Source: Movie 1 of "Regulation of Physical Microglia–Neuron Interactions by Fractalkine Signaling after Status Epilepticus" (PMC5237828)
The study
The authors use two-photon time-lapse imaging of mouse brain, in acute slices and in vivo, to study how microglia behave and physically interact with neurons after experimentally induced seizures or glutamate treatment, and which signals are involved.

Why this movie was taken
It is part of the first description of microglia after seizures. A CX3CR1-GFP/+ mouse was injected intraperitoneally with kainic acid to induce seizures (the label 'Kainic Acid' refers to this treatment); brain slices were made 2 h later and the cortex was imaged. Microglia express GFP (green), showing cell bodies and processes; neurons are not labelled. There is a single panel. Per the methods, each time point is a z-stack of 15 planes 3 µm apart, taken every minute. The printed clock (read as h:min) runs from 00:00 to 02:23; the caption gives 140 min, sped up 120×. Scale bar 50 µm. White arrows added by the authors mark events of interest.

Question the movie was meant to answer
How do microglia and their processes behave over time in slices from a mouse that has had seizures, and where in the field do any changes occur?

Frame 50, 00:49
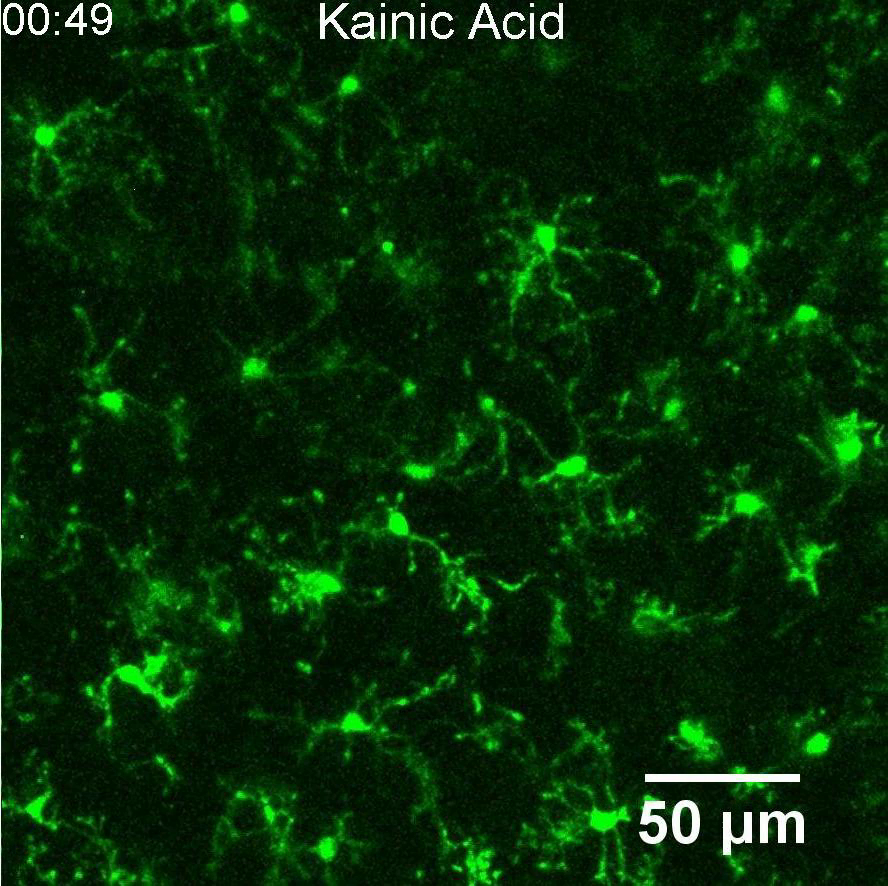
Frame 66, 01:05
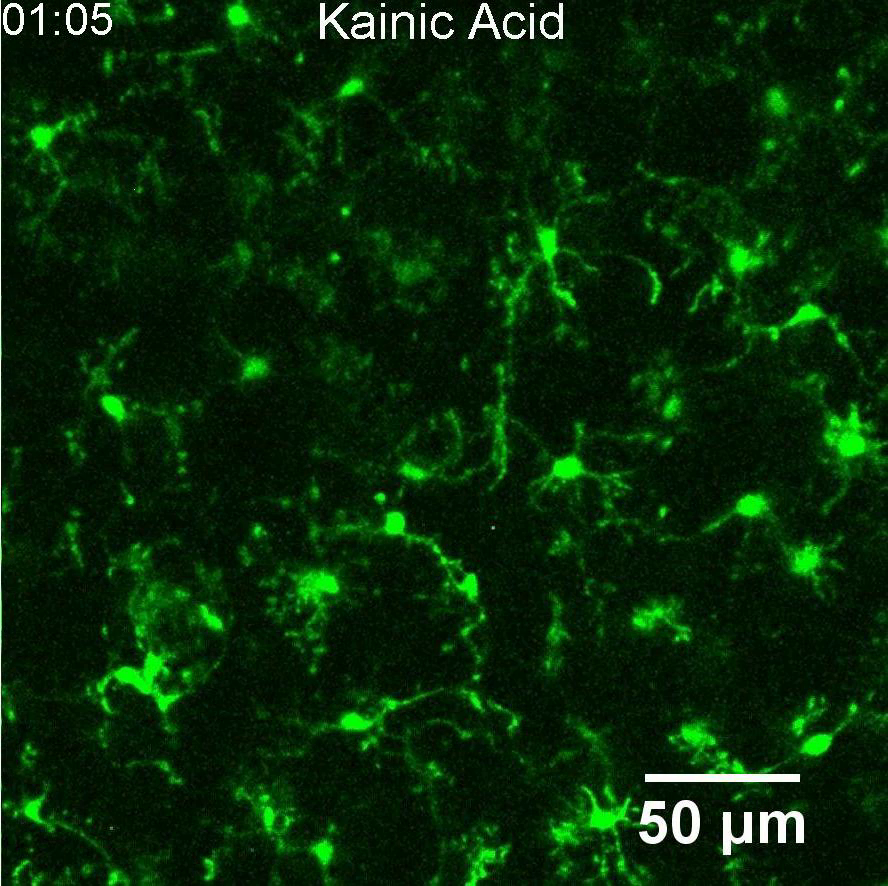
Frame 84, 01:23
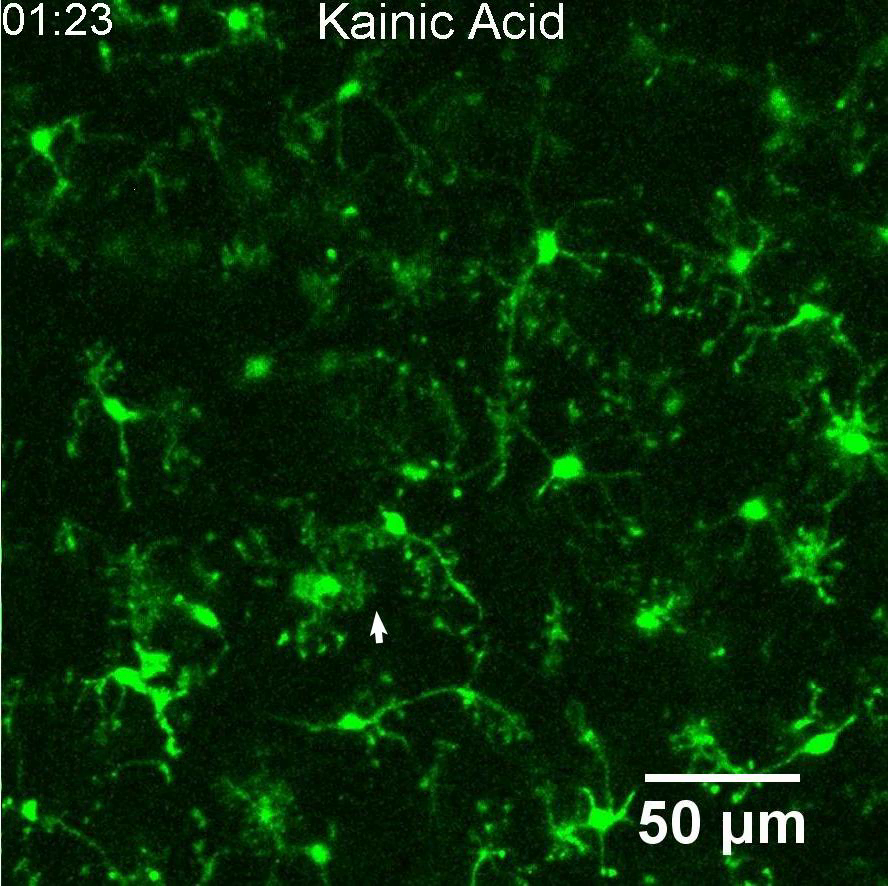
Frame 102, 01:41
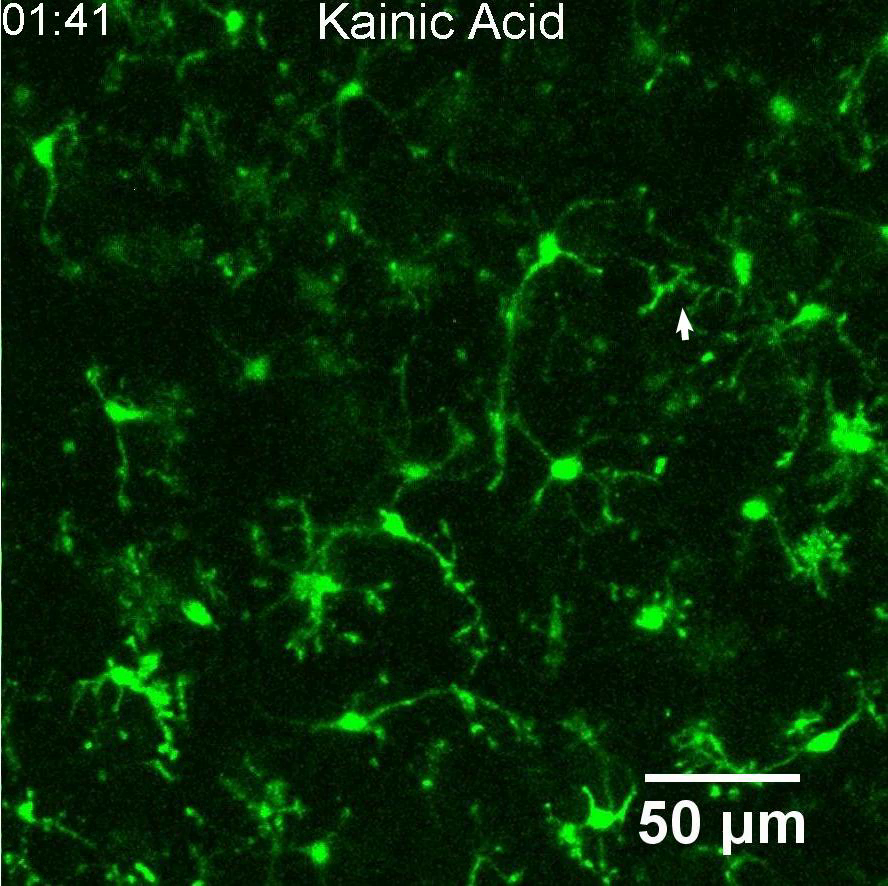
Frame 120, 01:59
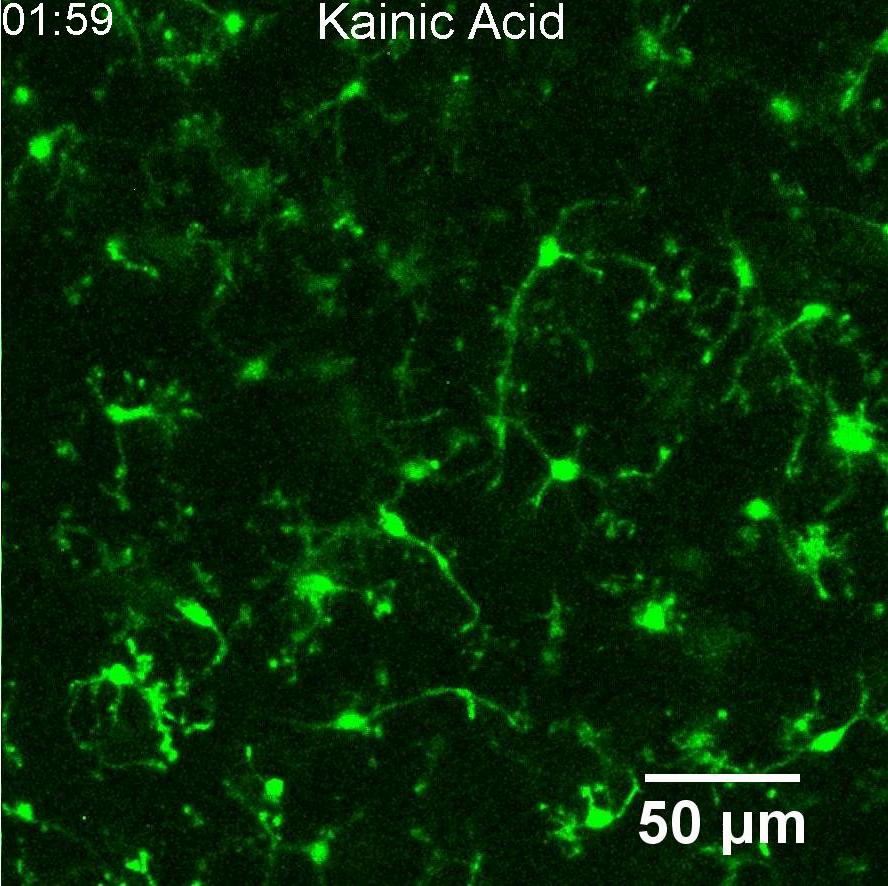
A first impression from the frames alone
Bushy microglia become nearly bipolar along a shared axis within about an hour, resembling early rod microglia. Seen: at 00:32-00:45 the upper-central cell carries a dense spray. From 00:57 one descending shaft dominates and persists, with beading, to 02:23. At about 01:13-01:29 a faint straight process extends from the opposite side of the soma, roughly collinear with the shaft. The left-hand cell also ends with one dominant process roughly parallel to that shaft. Earlier notes treated the shaft alone. Known from other work: rod-like microglia can align with neuronal processes in injured cortex. Inference: an unlabelled radial structure such as an apical dendrite or vessel may guide polarisation, starting within an hour rather than over days. The lower part of the shaft could belong to another cell.

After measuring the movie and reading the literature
Microglia lose branches; "rod" shaft joins two cells
In a brain slice from a mouse that had seizures, most microglia lose fine branches over two hours, and the one that seemed to become a two-ended rod has several arms, its long shaft apparently being two processes, probably from neighbouring cells, that met end to end.

What cannot be tested comes first: there is no untreated-slice movie, no depth data and no dendrite or vessel label. An automatic search for two-armed cells found none in 16, but missed most artificial rods, so it settles nothing.

The first reader saw a bushy microglial cell become nearly bipolar and proposed early rod microglia. The simplification is real and widespread: 14 of 16 tracked cells end with fewer processes around the soma, two with more. In the named upper-central cell a long descending line dominates from about frame 59. The field is steady.

That line is not one outgrowth. Its lower part is visible as a separate vertical process by frames 22-34, with a gap above it. By frames 42-55 a thin oblique process joins it to the soma below and to the right. Its top climbs about 23 um between frames 47 and 71, while the upper tip comes down much less. The gap fills, with brief breaks, and thins again from frame 137. The likely picture is two neighbouring cells meeting end to end; ownership and contact remain inferred.

Nor is the cell clearly bipolar. The ascending process is faint, was present early, and leaves 120-135 degrees from the shaft, not opposite it. Two side arms outlast and outshine it. Its soma rounds. The left-hand soma elongates, but across its descending process. Against this reading, directional order close to the upper soma does rise, and falls only at the outermost ring; two somata in the field end with aspect above 3.

Cells in other treatments lose arms too: 9 of 11 in glutamate Movie 2 and 4 of 6 in IL-1beta Movie 5, where decline begins before the drug label. Loss is larger in the seizure movie, which is also about twice as long. Acute slices are reported to halve process coverage in five hours. Slice ageing is thus the simplest candidate, not a demonstrated cause.

Weak vertical order is shared by the other treatments, so it gives no sign of seizure-driven alignment. Guidance by a dendrite is possible but untested.

Published rods arise over a day or more and couple end to end. The source paper covers focal convergence completed in minutes; the figures opened (1, 2, 3, 5, 8) show nothing like a lasting shaft. What is left is one event: two processes that meet and stay about 75 minutes, with a looser parallel in Movie 2.

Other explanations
(1) Early rod microglia: about 7%. For: fewer side processes, one long shaft, inner-ring axial order rises, two somata elongate beyond aspect 3. Against: arms not collinear, side arms remain, upper soma rounds, left soma lies across its process. The 0 of 16 search is weak evidence.
(2) An unlabelled dendrite or vessel guides the tips: about 25%, compatible with the best explanation. For: both tips lie on one near-straight vertical path; weak vertical order here (axial 0.11-0.17 after frame 19, tile value above the null 95% in 4 of 8 windows); Movie 3 shows a near-vertical dendrite. Against: no label; similar or stronger vertical order in glutamate and IL-1beta movies, present from their first frames in Movies 2, 4 and 5, and no steady rise here.
(3) Depth overlap of unconnected processes: about 25%. For: projection, recurring small gaps. Against: the lower tip advances toward the upper, and the joint fills and lasts.
(4) Drift, focus or bleaching: about 5%. Against: registration within 0.3 px between 8-frame steps. The upper soma itself moves about 7 um down; other tracked somata do not share it.
(5) A convergence event (MPC) with unusually stable contact: about 15%. The paper's glutamate MPCs complete in about 4-7 min and are focal.

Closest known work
Nearest: PMC11208608 (opened): in acute mouse slices microglial process coverage halves by 5 h, with somata and processes moving and morphology changing through P2Y12R and CX3CR1. Same: loss of processes over hours in slices. Differs: no seizure; no end-to-end joining in the passages read.
PMC3526458 (opened): rod microglia after diffuse brain injury in rat cortex, end-to-end coupled and radial from day 1. Same: end-to-end contact of neighbours. Differs: elongated cells, fixed tissue, a day or more.
PMC4022629 (opened): rod definition, cell length:width 1.79 at day 1, 3.35 at day 7, side processes retract. Whole-cell length:width was not measured here.
PMC4634193 (opened): microglia in hippocampal kainate slices at 48 h; primary processes 6 in controls, 5.5 and 7 after seizures. This goes against seizure alone reducing arms, at a different time and region.
PMC5237828 (source, opened): MPCs.
PMC11604457, PMC5415568, PMC4250916: search abstracts only.
Left as new: one live example of two processes approaching, joining and lasting about 75 min.

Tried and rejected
Opposed-arm search: 0 of 16, 0 of 11, 0 of 6 cells, but insensitive (17 of 60 bright, 3 of 60 faint synthetic rods found), so not used as proof. Field orientation: weakly vertical, no steady rise, shared with other treatments. Dark-background orientation: late main movie about horizontal, so it does not explain the vertical bias there; Movie 5 frame 1 background is itself vertical, so that movie's early value may be partly an artefact. Left-hand ring tracking jumps before frame 24 and after about 128; only middle values used. Automatic tip tracking jumps between gaps after about frame 71. Fixed-offset background for the joint was contaminated, so the joint is judged by its own time course. Median soma elongation: no trend, although two somata exceed aspect 3 at the end.

